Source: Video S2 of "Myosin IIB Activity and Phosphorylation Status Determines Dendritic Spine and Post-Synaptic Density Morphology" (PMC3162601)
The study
The authors use cultured rat neurons to test what non-muscle myosin IIB, an actin-binding motor protein, and its regulation do in dendritic spines (small protrusions on dendrites that receive excitatory synapses) and in the post-synaptic density. They use knockdown, inhibitors and mutants.

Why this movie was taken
According to the caption, it is the control for a companion movie of neurons with myosin IIB knocked down by shRNA. Living hippocampal neurons from E19 rat embryos, 14 days in culture, co-express GFP and a control empty vector. GFP, shown in greyscale, fills the cell and shows its shape; it does not report myosin or synapses. Single panel, time-lapse confocal imaging, one image per minute, 20 frames, played at 3 frames per second. No clock or scale bar is visible in the frames shown.

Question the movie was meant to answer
How do the protrusions along the dendrites behave over minutes in control neurons, in number, length and shape?

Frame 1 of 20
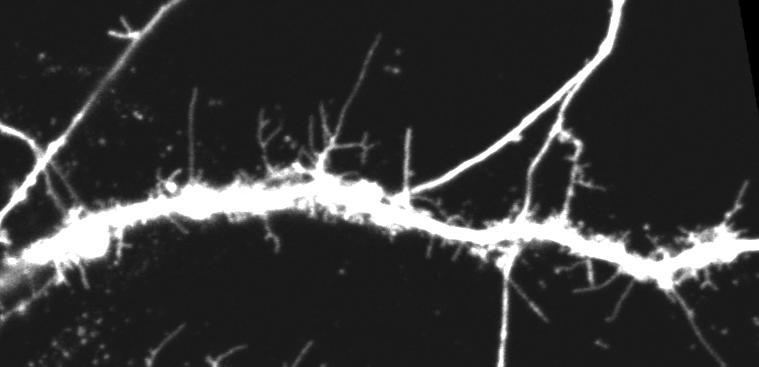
This hippocampal neuron is at the stage when dendrites convert exploratory protrusions into synaptic spines. A thick dendrite crosses the field, and its flanks carry a dense fringe of short protrusions together with long, thin filopodia, several of them forked or bearing side twigs. The smoother, thinner processes running off or across it are probably finer dendrites or axons; GFP fills cytoplasm and cannot tell them apart.

From other work, filopodia extend when actin polymerises toward the tip, and retract when actin flows rearward and disassembles. Those that contact an axon may stabilise, shorten and form a bulbous head. Myosin IIB crosslinks and contracts actin, and is thought to help drive this maturation. Here it should be at its normal level, since the neuron carries only an empty vector, so the movie sets the baseline turnover against which knockdown can be judged.

At the start, the dendrite looks immature but active: headless filopodia are prominent, and clear mushroom-shaped spines are hard to find, although the GFP-saturated shaft could hide short ones. The branched protrusions, including twigs on the slender process joining the dendrite from above, suggest recent actin-driven growth, but one frame cannot show which are growing, retracting or stable.

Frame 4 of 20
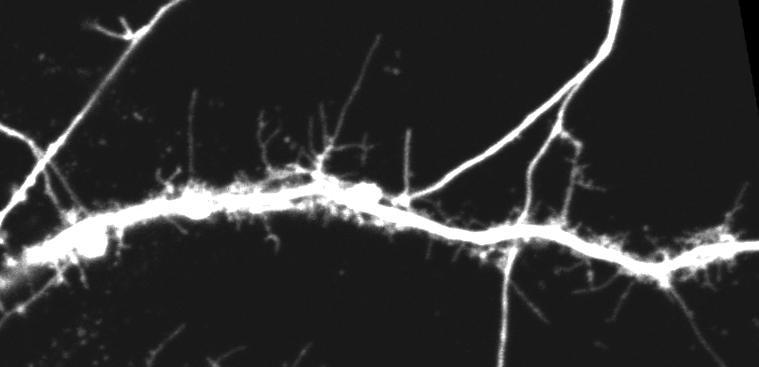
The neuron remodels its protrusions selectively: most hold still while a few grow or reshape. The clearest growth is on the slender process crossing the upper left, where one side twig barely changes at first, then doubles its reach within a single minute, and ends in a faint, slightly broadened tip. Its upright neighbour on the same base stays at its starting length, so the growth is local to one prong. Such a burst fits local actin polymerisation outpacing rearward flow, though GFP shows only the shape.

On the main dendrite, the rounded node at the base of a short forked protrusion narrows step by step over the three minutes, but a small bright node and both prongs remain. A nearby unbranched filopodium dims in parallel, so focus could account for much of this and a lost spine head is not shown. The forked, hooked protrusion on the opposite flank arches its longer arm slightly more.

The long filopodia keep their lengths, as do the twigs I took as signs of recent growth near the right-hand branch, so branching alone does not mark active growth. The dendrite has not thinned: its protrusions dim, yet the upper-left process does not, which points to a focus shift more than to bleaching of GFP.

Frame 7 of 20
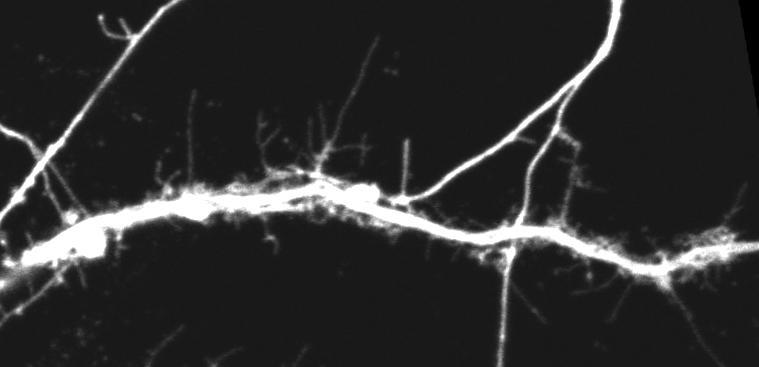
The neuron keeps redirecting individual protrusions while most of its long filopodia hold their length. The twig that had just grown on the upper-left process stops extending outward; within a minute it loses about a fifth of its length and its outer part swings upward into a hook, which by now ends in a compact, bright tip. In that same minute its upright neighbour lengthens by about a third, then shrinks back by now. Probably the actin bundles are bending or pivoting, as filopodia do when they search, and the tip may be curled or swollen. GFP cannot tell whether a synapse is forming.

The process joining the dendrite from above sends out a short side twig in the last minute. It grows from a bump that was already there at the start, had shrunk, and swelled again a minute before, so an existing site of protrusion has become active again. Over that same minute the straight filopodium beside the junction loses about a seventh of its length, so extension and retraction are set locally.

On the main dendrite, the forked protrusion extends one prong into a thin curved filament. The hook on the opposite flank keeps its arched shape.

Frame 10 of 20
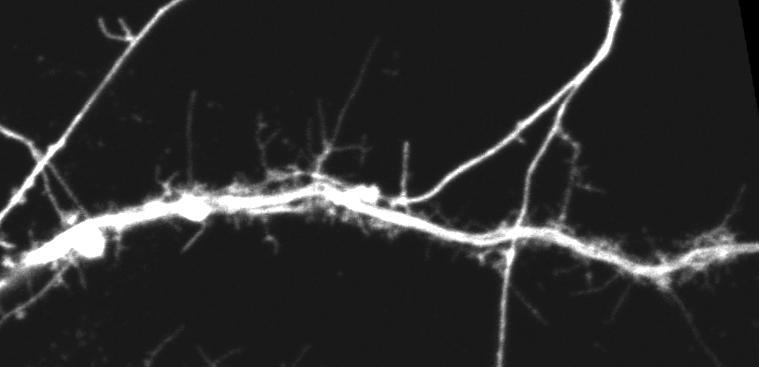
The neuron now balances growth with loss: a new filopodium appears while several recent extensions are withdrawn. The clearest addition lies below the swelling on the left half of the main dendrite. A short stub shows first, pointing the other way; within the next minute a straight, headless filopodium stands there at nearly full length, then holds. Rapid actin polymerisation could do this, though a protrusion pivoting into the focal plane would look similar, and the stub's change of direction fits that.

The young side twig on the process joining from above lasts only about three minutes before shrinking back to a bump, and the curved filament on the forked protrusion is reduced to short prongs. A small twig on the slender bridge near the right-hand branch first compacts, then largely withdraws, while its neighbour on the other side persists. Probably protrusions without stabilising contacts or crosslinked actin collapse.

The upper-left twig keeps its hook and nearly all its length, but the compact tip is gone within a minute. That tip was therefore probably a transient curl or swelling, not a lasting spine head. Its upright neighbour lengthens briefly and shortens again. The long filopodia remain largely stable.

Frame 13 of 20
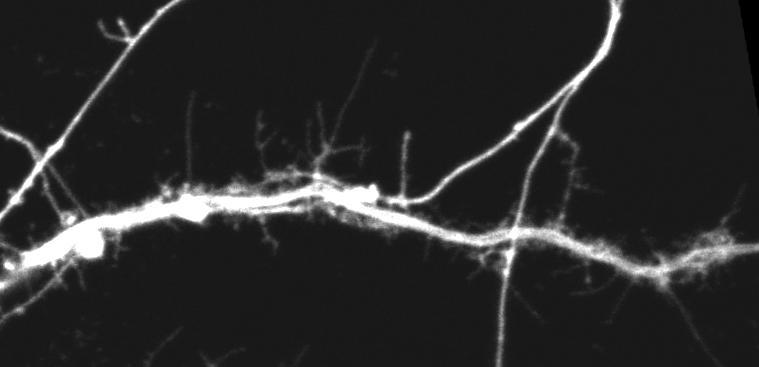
The neuron again trades protrusions, with no obvious change in overall density. The straight filopodium that had appeared below the swelling on the left half of the main dendrite shortens over two minutes, then is gone in the third. Its hold was only a brief pause, so it was probably never anchored by a partner or crosslinked actin, though a swing out of focus could look the same.

The filopodium beside the junction reverses its earlier retraction: it stays short for two minutes, then in the last one regains its full starting length and gains a small bright tip. In other work tip swelling accompanies the conversion of a filopodium into a spine (PMC7566000), but the upper-left twig lost a similar tip, and its upright prong now brightens at the tip too.

The process from above now carries a compact swelling. It sits on the opposite flank from the collapsed side twig and slightly nearer the fork, where a slight bulge had preceded it, so it is not simply the twig's withdrawn cytoplasm; a passing varicosity or a second protrusion site fits better.

Beneath the dendrite, next to the crossing process, a thin filopodium grows out in the last two minutes. At the far left, a thin process extends within one minute to meet or overlap the dendrite, then stays but grows fainter; GFP cannot show whether they touch.

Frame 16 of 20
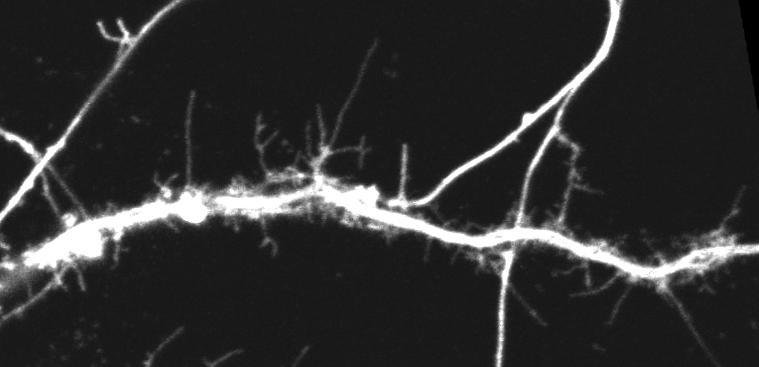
The upper-left process now starts remodelling along its shaft. Within the first minute a thin strand separates from the shaft just below the forked twig, and by now fine links span the gap between twig base and shaft. This could be an actin-based membrane fold or a filopodium lying alongside; GFP shows only cytoplasm. The upright prong lengthens briefly in the same first minute, then shortens.

The filopodium beside the junction loses its bright tip and about a fifth of its length within the first minute, then holds at the shorter length. That tip therefore did not mature into a spine head. Its foot flares to one side as the tip withdraws, then narrows again. Probably actin disassembly or rearward flow outpaced polymerisation at the tip, although bending out of focus could also shorten it.

The compact swelling on the process from above shifts toward the fork by about two shaft widths, mostly in the last two minutes, and now bulges to one side. This favours a moving varicosity, perhaps carrying transported cargo; a new bump nearby is also possible.

The thin filopodium beneath the dendrite and the far-left process that had met it both withdraw, while the long filopodia keep their reach. In the last minute the dendrite and its protrusions brighten while the upper-left shaft dims, so the focal plane has moved. Finer protrusions that now stand out are not evidence of new growth.

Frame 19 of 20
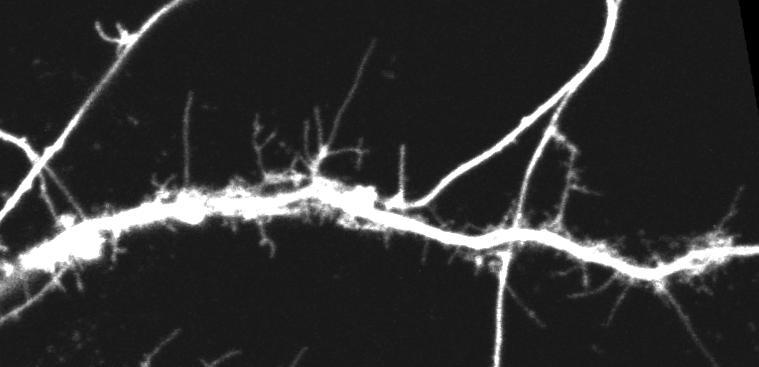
The upper-left process fills the base of its forked twig: within the first minute a bright, webbed patch forms between twig and shaft, and by now it is a broad, mostly solid wedge. The thin strand below it persists. Cytoplasm, possibly drawn in by a spreading branched actin network, would give this shape. The upright prong ends slightly shorter while the hooked one holds its length, so the growth is at the base and not at the tips.

The filopodium beside the junction does something similar on a smaller scale: it keeps its length, but its base widens into a triangular foot by the second and third minutes, with no head at its tip.

The bulge on the process from above drops to about half its height within the first minute, then stays where it is. A travelling varicosity would have had to stop there, so a local bump, or one turning partly out of focus, fits as well.

Beneath the dendrite, next to the crossing process, a short protrusion again shows the compact bright end it had in the opening minutes, so this is a possible spine head that focus had blurred and not a newly formed one. GFP cannot show a synapse. The long and branched filopodia keep their reach, so this presumed control neuron combines a stable majority with a few protrusions remodelling locally within minutes.

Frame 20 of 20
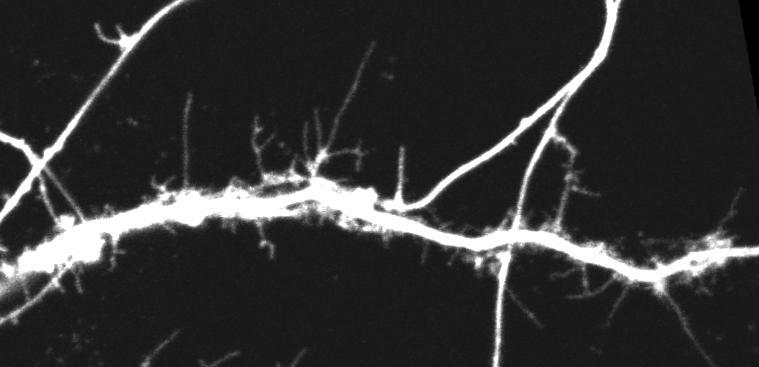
The neuron ends the recording with almost all its protrusions held in place: over this last minute the long filopodia, the forked cluster and both prongs of the upper-left twig keep their reach, or very nearly so. The wedge at the base of that twig becomes more solid, while the thin strand below it is no longer separate from the shaft; it may have merged with it, or slipped out of focus.

The filopodium beside the junction keeps its length and its triangular foot, which becomes slightly narrower and more even. The foot has flared and narrowed before, so it does not yet count as a stable spine base. A very fine strand between the joining process and the main dendrite fades and breaks up, which could be withdrawal or a small focus shift. The compact bright end beneath the dendrite, next to the crossing process, persists, but GFP alone cannot call it a mature spine head.

Over about 19 minutes, this presumed control neuron kept most protrusions while a minority grew, bent or withdrew, with no clear filopodium-to-mushroom-spine conversion. Any role of myosin IIB in that balance must come from comparison with the knockdown.

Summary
The neuron's dendrites carry protrusions supported by actin. Known from other work, these extend when polymerisation outpaces rearward flow and disassembly, and contact or crosslinking can stabilise them. Here most long and branched filopodia kept their reach for all 19 minutes, while a minority changed within single minutes.

By 2 minutes a twig on the upper-left process had doubled its reach, and by 4 minutes it had shortened by about a fifth and hooked; it stayed hooked to the end. The process descending from above put out a side twig at 6 minutes from a bump present since the start, and it had collapsed back by 9. A straight filopodium below the swelling on the left half of the main dendrite stood at full length at 8 to 9 minutes and was gone by 12, although focus may contribute. The filopodium beside the junction shortened at 6 minutes, regained its full length with a bright tip at 12, then lost both by 13. From 13 minutes a strand, then a filled wedge, formed at the base of the upper-left twig.

The neuron thus probably regulates each protrusion locally. The dendrite's protrusions dimmed and recovered largely with focus: the upper-left process changed in the opposite sense. Brightness therefore does not report growth.

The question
The movie answers partly. In this presumed control neuron, I followed both gains and losses of protrusions, but did not count them all, so their net balance is not established. Two long filopodia on the main dendrite, traced through every frame, varied in length by only a few per cent. Length changes elsewhere are local and reversible, as the junction filopodium shows in frames 1, 7, 13 and 14. Shape changes include hooking, temporary tip swelling and spreading at the base. I saw no clear conversion of a filopodium into a mushroom spine; one compact end beneath the dendrite, present early and again late, remains a candidate spine. In the companion knockdown movie the filopodia look longer and more of them rearrange, as its caption says, but those two fields differ and I did not measure the difference. Saturated GFP hides short spines, and one neuron in 19 minutes cannot reveal what myosin IIB contributes.

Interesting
1. The dimmer shaft resolves into two strands in places (frames 7 and 13), and the process from above appears to curve along it. The "dendrite" may be bundled neurites, so my "joining" reading may be wrong and protrusions could be assigned to the wrong parent. Moderately sure; test with sparse two-colour labelling, MAP2 and axon markers, and z-stacks.

2. Headless, branched filopodia persist, although dendritic filopodia are described as constantly protruding and retracting in search of partners (PMC3049770). Unlabelled axons may anchor them, or their actin may be stably crosslinked. The persistence is clear, the cause a guess; test with axon and PSD-95 labels, plus actin photobleaching.

3. Some changes recur at fixed sites, not only at tips. The process from above grew its twig from a bump that outlived it, while a separate swelling on its opposite flank shifted toward the fork and then stayed (frames 1, 7, 13, 16 and 20). The upper-left twig's base and the junction filopodium's foot spread into wedges (frames 14 to 20). These may be local hot spots of branched actin. The shapes are clear, the cause a guess; test with faster z-stacks using actin and Arp2/3 markers.

